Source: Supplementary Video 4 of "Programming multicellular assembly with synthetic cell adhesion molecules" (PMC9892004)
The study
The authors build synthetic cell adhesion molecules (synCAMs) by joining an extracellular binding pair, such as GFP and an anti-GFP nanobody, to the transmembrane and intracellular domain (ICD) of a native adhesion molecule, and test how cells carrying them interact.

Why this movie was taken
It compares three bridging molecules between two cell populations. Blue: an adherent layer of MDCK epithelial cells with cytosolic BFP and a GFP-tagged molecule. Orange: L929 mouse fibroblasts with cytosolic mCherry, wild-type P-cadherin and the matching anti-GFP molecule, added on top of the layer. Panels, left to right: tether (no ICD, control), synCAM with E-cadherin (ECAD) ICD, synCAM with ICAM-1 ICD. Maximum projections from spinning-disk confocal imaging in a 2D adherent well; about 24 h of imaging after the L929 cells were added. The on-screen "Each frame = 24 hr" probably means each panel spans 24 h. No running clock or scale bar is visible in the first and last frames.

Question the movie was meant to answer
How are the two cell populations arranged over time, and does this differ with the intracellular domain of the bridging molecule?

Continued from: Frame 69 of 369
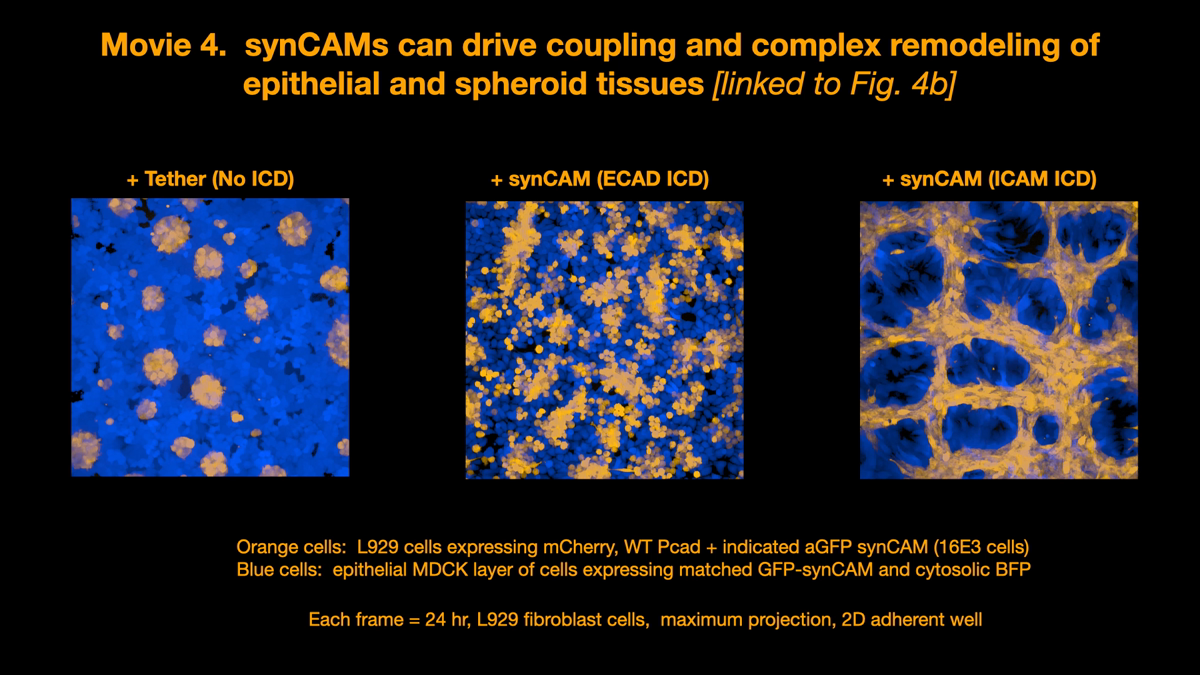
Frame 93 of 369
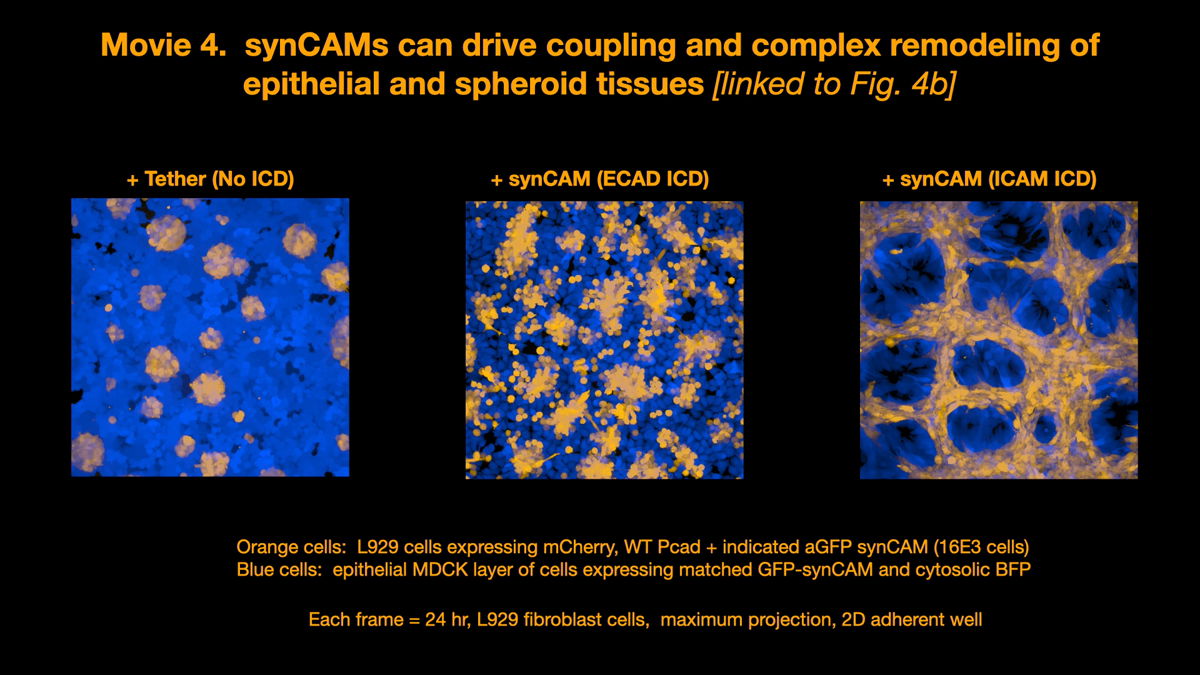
Tether fibroblasts still fuse when chance brings aggregates together. A small ball in the upper middle drifts against its large neighbour by the end and remains a lobed pair, as P-cadherin would favour. Loosely held aggregates evidently wander far enough to meet.

ECAD fibroblasts gather further, so scattered chains become fewer, chunkier clusters and their covered area keeps falling, to about 39% of the field. Several clusters now send out thin, pointed processes over the epithelium, the clearest sign yet of spreading. E-cadherin-tail bonds may be giving them traction, though they could be gripping matrix at gaps in the layer, and most bodies stay round.

ICAM fibroblasts keep their anchored mesh but begin to widen it, from about 47 to 50% of the field. The central MDCK island narrows, the smallest persisting island shrinks, and strands look broader and less cable-like. mCherry in the strands dims as they widen, so the fibroblasts are probably thinning out sideways, though bleaching or division could contribute. BFP looks more mixed into the strands, but at a given mCherry brightness it is no stronger than before. The paler look therefore comes from dimmer fibroblasts and is not evidence that they interleave with MDCK cells.

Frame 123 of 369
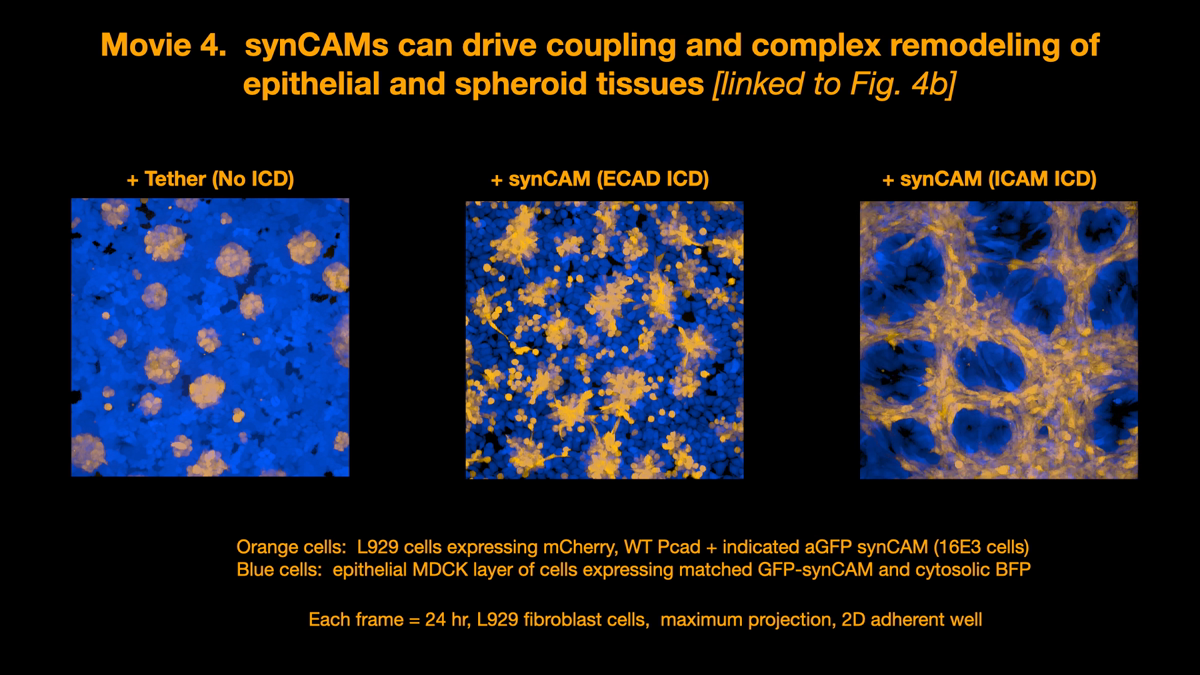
ICAM fibroblasts now widen their strands at the expense of the MDCK islands. The smallest persisting island shrinks steadily to a sliver, its lower neighbour contracts, and fibroblasts cross the margins of the upper islands as oblique, elongated cells, leaving borders less smooth. That looks less like pure tightening of a mesh and more like fibroblasts spreading or proliferating over the epithelium, with ICAM-tail bonds probably helping them keep hold. Mottled BFP within the broad strands suggests MDCK cells persist there, though overlap could still pass for mixing.

ECAD fibroblasts move further from simple rounding. Stray cells become fewer as clusters gain members, and several clusters turn star-shaped, sending long thin processes over the epithelium, some toward neighbouring clusters. Traction through E-cadherin-tail bonds is plausible, but rounded cells remain common.

The lobed tether pair completes its fusion into one round ball, as expected from P-cadherin and cortical tension, while most other balls stay separate and unspread.

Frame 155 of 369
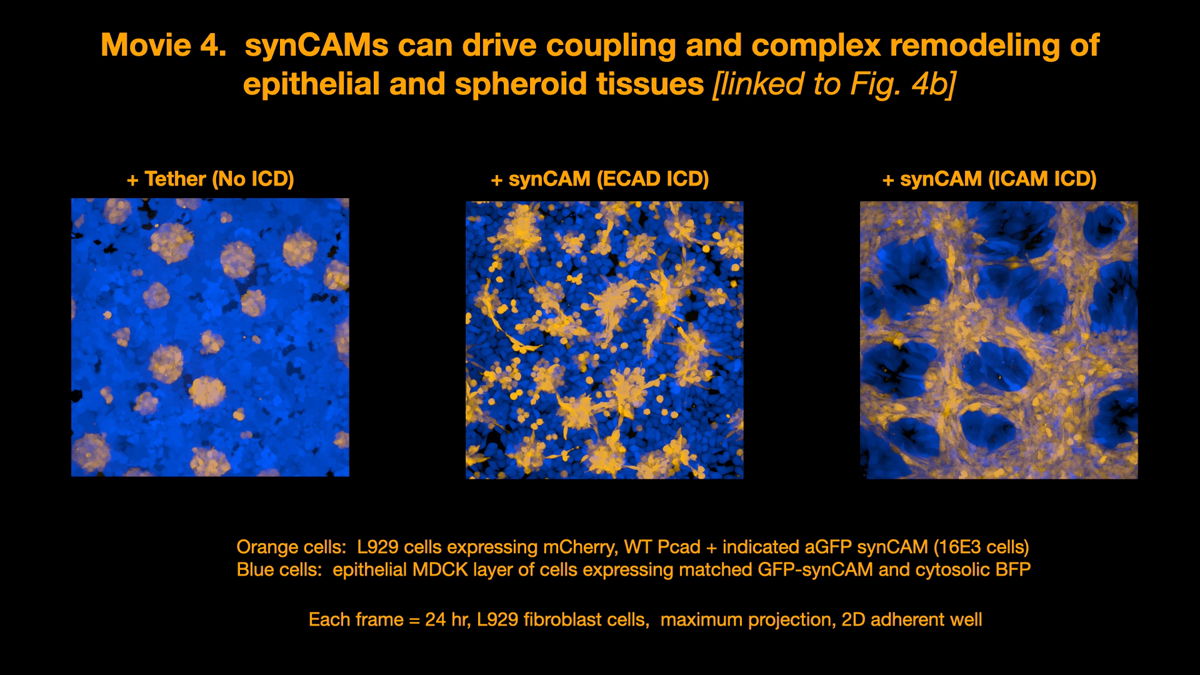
ECAD fibroblasts are changing shape as they gather. Many clusters that were round-celled with a few processes now bristle with flattened, spindle-shaped cells, and some elongated cells point toward or bridge neighbouring clusters. At the left, a long process already reaches a small group of cells lower down, and during the interval it thickens while cells at its far end elongate beside a dark gap in the MDCK layer. Covered area still edges down to about 35% of the field, so the spindles do not yet widen the population's hold. E-cadherin-tail bonds, probably linked to actin through catenins, may give enough traction to oppose P-cadherin rounding. The cells elongating at the gap make grip on exposed matrix an equally real possibility. With both panels stepping once per eight frames, this comes many images later than the ICAM cells' reshaping.

ICAM fibroblasts keep advancing over the MDCK islands. The last sliver of the smallest island disappears, the lower central island flattens and loses about a quarter of its area, and strands broaden from about 54 to 56% of the field. They also look more even and paler, mainly because mCherry dims, as expected if the fibroblasts thin out over the layer, although bleaching could add to it.

Tether balls only drift slightly and stay compact, and the gaps in the MDCK layer around them do not change.

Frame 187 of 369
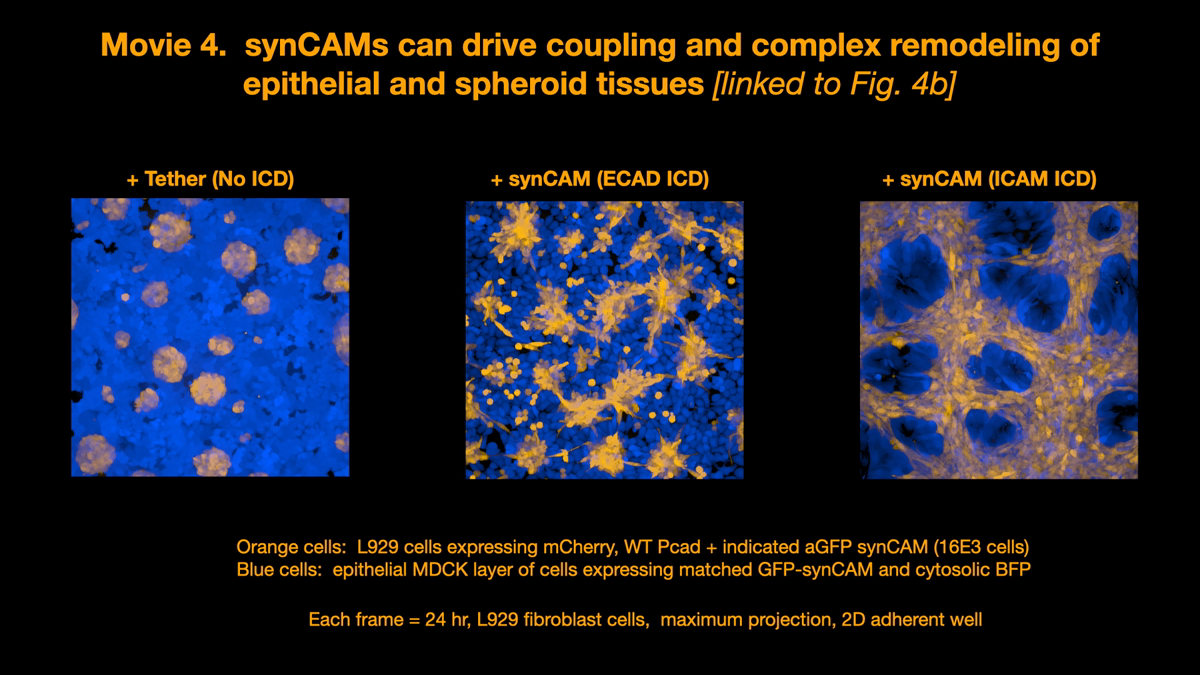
ECAD fibroblasts begin joining whole clusters, not just gathering stray cells. Two neighbouring clusters in the lower middle, already bridged by spindle cells, merge into one broad curved body, and those near the centre become linked by an arch of spindle-shaped cells. Outgrowth over the epithelium probably brings cells close enough for P-cadherin to join them, with E-cadherin-tail bonds giving traction. Not every contact lasts: the long process at the left becomes a free spindle-shaped cell, parting first from its cluster and then from the group it had reached. It was therefore probably a cell crawling out of the cluster rather than a stable bridge. Many cells there remain round.

ICAM fibroblasts slowly squeeze some MDCK islands. The small upper-right island loses more than a third of its area and the central one narrows around a pinched left lobe, while the lower-central and large ones roughly hold. A few fibroblasts in the strands, some paired, round up brightly and then blend back in, which suggests division. The total gain in cover is only about 1% of the field.

Tether balls only drift and round slightly. They send no spindle cells onto the layer, so unbacked bonds still support neither spreading nor linkage.

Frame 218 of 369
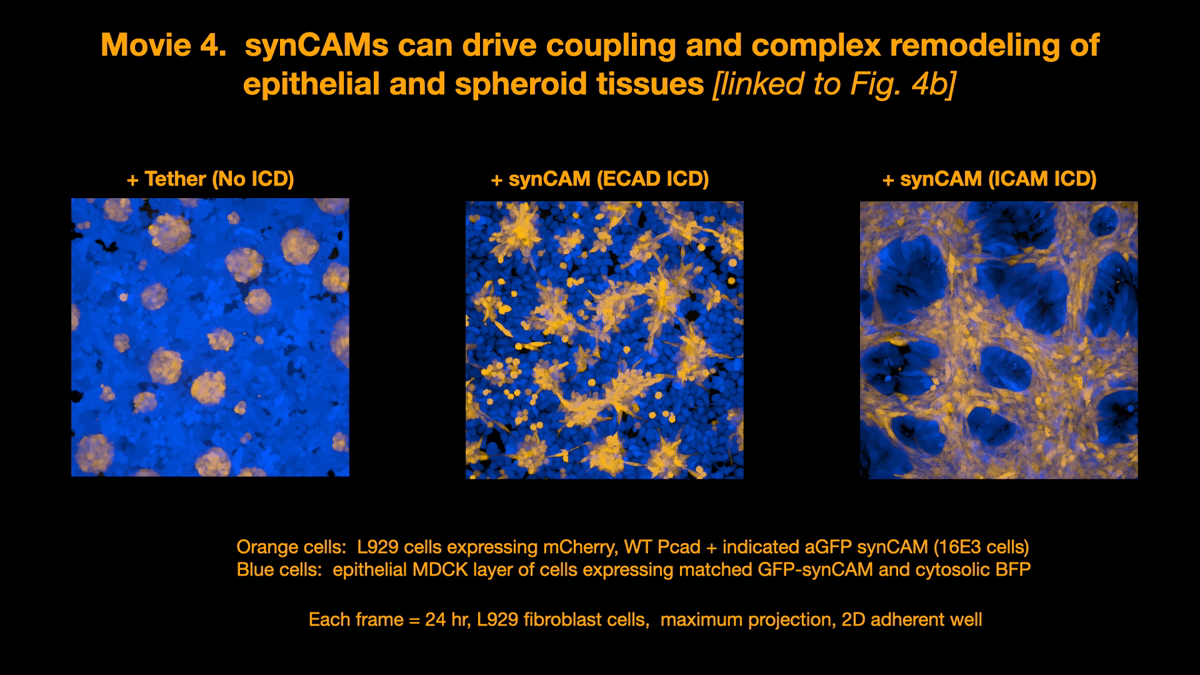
The ICAM fibroblasts keep closing in on the epithelium selectively, and they do it early in the interval. They cover the ragged left lobe of the central MDCK island, leaving a smaller, smooth oval, and the small upper-right island contracts slightly. The large islands mostly change outline rather than area, while elongated fibroblasts line up along the strand between the two right-hand ones. Tension carried through P-cadherin, with ICAM-tail bonds as anchorage, probably straightens these margins and aligns the cells, but the lost lobe could have been overgrown, pulled in or mixed into the strand. After this early phase, the network stays essentially fixed.

The ECAD clusters and even their stray round cells do not move at all, so that panel has probably stopped advancing; I would not take it as a stable end state.

Tether balls still drift slightly, and the two near the centre move a little further apart. They neither spread nor fuse, consistent with weak anchorage.

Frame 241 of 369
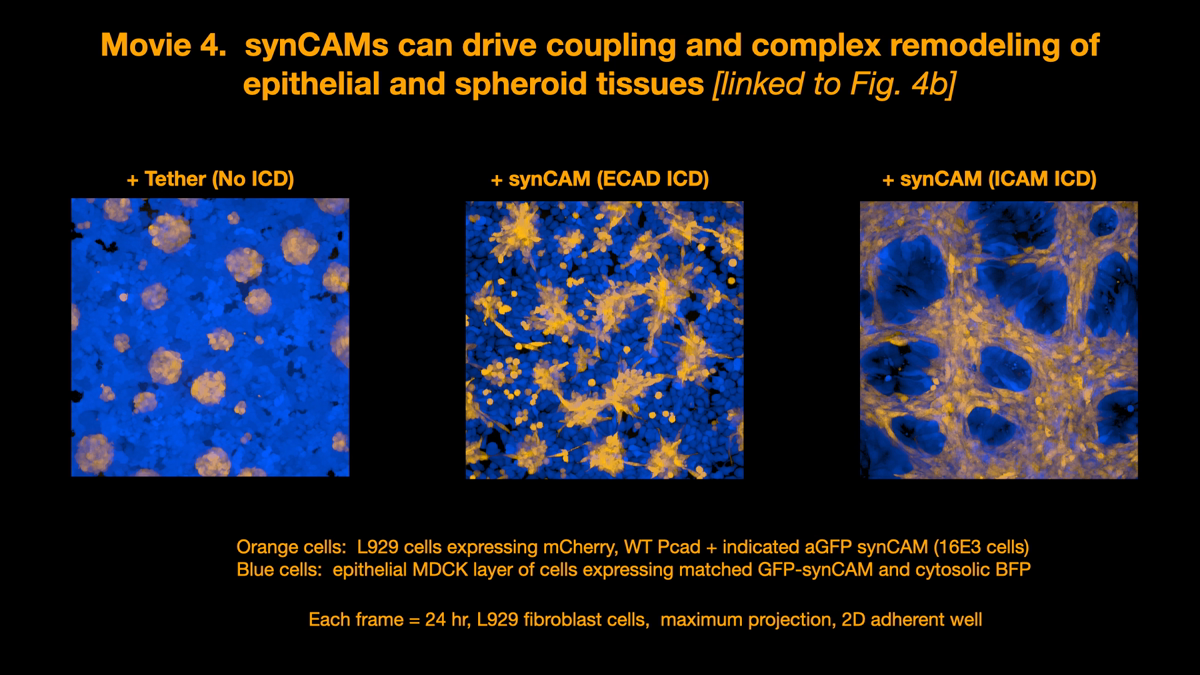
None of the three populations visibly changes: tether balls, ECAD clusters and ICAM strands all keep their outlines, down to single rounded fibroblasts and fine processes. Living fibroblasts would shift at least slightly, so playback has probably stopped on the last images. The ICAM network's late stillness, which I noted earlier, is therefore better read as the end of its sequence than as mechanical equilibrium.

If these are the endpoints, the arrangements differ with the bridge's intracellular domain. Tether fibroblasts remain sorted into compact balls on exposed epithelium. ECAD fibroblasts form star-shaped clusters that grip and spread, with many cells still round. ICAM fibroblasts make a broad sheet of strands around MDCK islands, with BFP mottled through it. This fits cytoskeletal coupling helping heterotypic contacts compete with P-cadherin, though starting cell numbers differed and the projection still cannot separate overlap from mixing.

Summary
The fibroblasts hold to one another through P-cadherin and to the MDCK layer through GFP–anti-GFP bonds, so their arrangement reflects a contest between the two, shaped by what backs the synthetic bond. All three populations began as mostly round, barely spread cells (frame 1). Tether fibroblasts compacted into separate balls by frames 29–37, and afterwards only drifted or occasionally fused. ICAM fibroblasts joined into a branching network by frame 19, with almost no gain in covered area. They pulled it into taut cables around MDCK islands by frame 53, then broadened the strands from about frame 83 and overran small islands. ECAD fibroblasts clustered slowly as round cells with a few isolated elongated ones, extended several processes by frame 93, formed star-shaped clusters by frames 123–155, and partly joined by frame 187. Each panel takes one new image every eight frames, 24 or 25 images in all, so each step is probably about an hour. On that reading the panels never differ by more than about two images: tether balls form within 3–4 h and the ICAM network within about 1 h, while ECAD processes become common only after about 12 h. The last new images come at frames 181 (ECAD), 197 (tether) and 203 (ICAM); the rest is a held picture.

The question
Yes, for arrangement. It clearly differs with the intracellular domain: without one, fibroblasts sort into compact balls on exposed epithelium, shrinking from about 40 to 17% of the field. With the ECAD tail, they form star-shaped clusters beside remaining round cells, falling from about 48 to 35%. With the ICAM-1 tail, they form broad strands around MDCK islands, rising from about 44 to 58%. Frames 53, 155 and 241 show this best. It fits cytoskeletal coupling letting heterotypic contacts hold against P-cadherin-driven compaction, but that mechanism is inferred. Starting fibroblast numbers and clustering differed (frame 1), each condition is one field, and bond levels are not shown. Maximum projections also cannot tell true mixing from fibroblasts lying over MDCK cells.

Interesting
First, the ICAM network changes mode: strands tighten into cables at constant cover (frames 19–75), then widen while small islands close (frames 83–203). Total projected mCherry stays nearly level as the strands widen and dim, so thinning over the layer may suffice, though bleaching could hide proliferation. The growing BFP–mCherry blend follows that dimming and is not evidence of interleaving. I am confident of the sequence, not the cause. Blebbistatin, a proliferation block and z-stacks would separate these.

Second, sharp dark streaks open inside MDCK islands between ICAM strands. They grow from under 1% to about 8% of the uncovered layer by frame 75, then recede to about 5% as strands widen, while gaps in the tether layer stay below 1%. Fibroblast pull may thin, fold or open the epithelium while the mesh is tightening. Confidence in the rise and fall is high, in the cause moderate. Membrane-labelled MDCK cells, z-sections and laser cutting of strands would test it.

Third, most ECAD fibroblasts stay round for about half the movie, then send out spindle-shaped cells from clusters (frames 93–187), and one spindle cell leaves its cluster altogether. Catenin-linked contacts may need time or cluster size to mature, or cells may be gripping exposed matrix, since some early elongated cells lie beside gaps in the layer. Confidence in the order is high, in the cause low. Catenin-binding tail mutants, varied seeding density and a sealed epithelium would test it.

